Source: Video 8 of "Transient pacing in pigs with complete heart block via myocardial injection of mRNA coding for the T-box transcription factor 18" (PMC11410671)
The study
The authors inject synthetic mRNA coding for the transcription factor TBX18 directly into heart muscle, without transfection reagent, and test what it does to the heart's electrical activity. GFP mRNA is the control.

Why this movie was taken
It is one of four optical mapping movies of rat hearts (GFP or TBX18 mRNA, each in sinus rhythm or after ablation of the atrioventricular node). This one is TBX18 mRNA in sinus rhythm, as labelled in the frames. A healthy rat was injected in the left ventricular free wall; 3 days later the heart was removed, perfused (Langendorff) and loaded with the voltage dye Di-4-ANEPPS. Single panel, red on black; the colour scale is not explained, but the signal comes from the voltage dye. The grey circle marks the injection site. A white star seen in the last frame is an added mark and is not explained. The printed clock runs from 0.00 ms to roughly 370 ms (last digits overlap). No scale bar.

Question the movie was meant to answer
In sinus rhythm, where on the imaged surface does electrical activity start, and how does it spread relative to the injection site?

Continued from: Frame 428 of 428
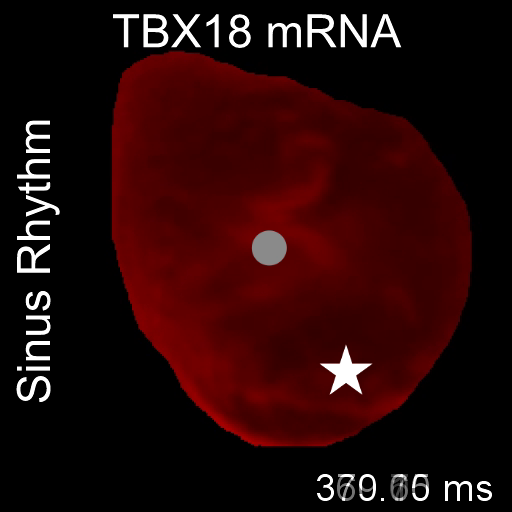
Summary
The rat ventricle behaves as a coupled muscle sheet driven from elsewhere, and it responds to two similar beats. It is near rest at 0 ms. Myocytes near the star, toward the likely apex, begin depolarizing by about 3 ms. Separate regions at the basal margin and beyond the injection site follow at 6.6 to 8 ms, and the regions merge by about 10 ms, with the far basal corner last at about 13 ms. Most of the surface (the middle 90 percent) reaches half activation within about 3.5 ms. In the companion movie of a TBX18 heart after atrioventricular node ablation, where one wave crosses the muscle, this takes about 12 ms. Such fast spread here fits His-Purkinje delivery across the inner wall, with sodium current and gap junctions carrying excitation outward.

Repolarization starts early and lacks a sustained plateau, as known for rat myocytes with strong potassium currents. The signal levels off by about 130 to 150 ms, although wall relaxation probably prolongs this tail. The second upstroke comes at about 272 ms, 267 ms after the first (roughly 225 beats per minute), and repeats the first beat's layout. The ventricle is again near rest at about 370 ms.

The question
Activity on this surface starts near the star, away from the injection site, in both beats (frames 21 and 233). It spreads mainly toward the base and reaches the injection site from the apical side (frames 32, 41, 246 and 256). Other regions activate separately, and no wave leaves the injection site (frames 62 and 264). The GFP control heart in sinus rhythm likewise starts toward the apex, away from its injection site.

The movie answers the surface question clearly but the mechanism only partly. The pattern fits sinus-driven capture of the injected cells, yet neither the atria nor deep layers are seen, the circle hides tissue, and only two beats are recorded. This movie cannot show whether TBX18-treated cells can pace, because faster sinus beats could mask them. In the companion movie after atrioventricular node ablation, the one recorded beat of a TBX18 heart does start beside the injection site, while a GFP heart still starts toward the apex.

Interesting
1. A central band around the injection site stays depolarized longest in both beats (frames 111 and 372), although the basal corner is excited later. A GFP control heart shows a similar graded zone, so TBX18 is probably not the cause; injection, normal regional differences or contraction could be. The central lag is reliable; the lateral margins are not, because they swap order between beats. Test with uninjected hearts, an excitation-contraction uncoupler and microelectrodes.

2. Patches near the circle that are relatively strong at 0 ms are also strong at the first peak but weak at the second peak (frames 1, 62 and 318). The streaks beside them do the reverse, weak at the first peak and strong in late diastole and the second beat (frames 62, 232 and 428). In the GFP heart the fine pattern instead repeats between beats. A slow rise beside TBX18-treated cells could be mistaken for pacemaker depolarization, but this paired reversal fits a small wall shift and a changing baseline. I am fairly sure of the reversal, moderately sure of movement. Test with ratiometric imaging and motion tracking.

3. The breakthrough layout repeats almost exactly between beats, probably reflecting stable Purkinje exits. An apical first breakthrough is also the usual pattern in mouse hearts (PMC7957598). I am fairly confident, though limited by two beats. Test with endocardial mapping or Purkinje ablation.

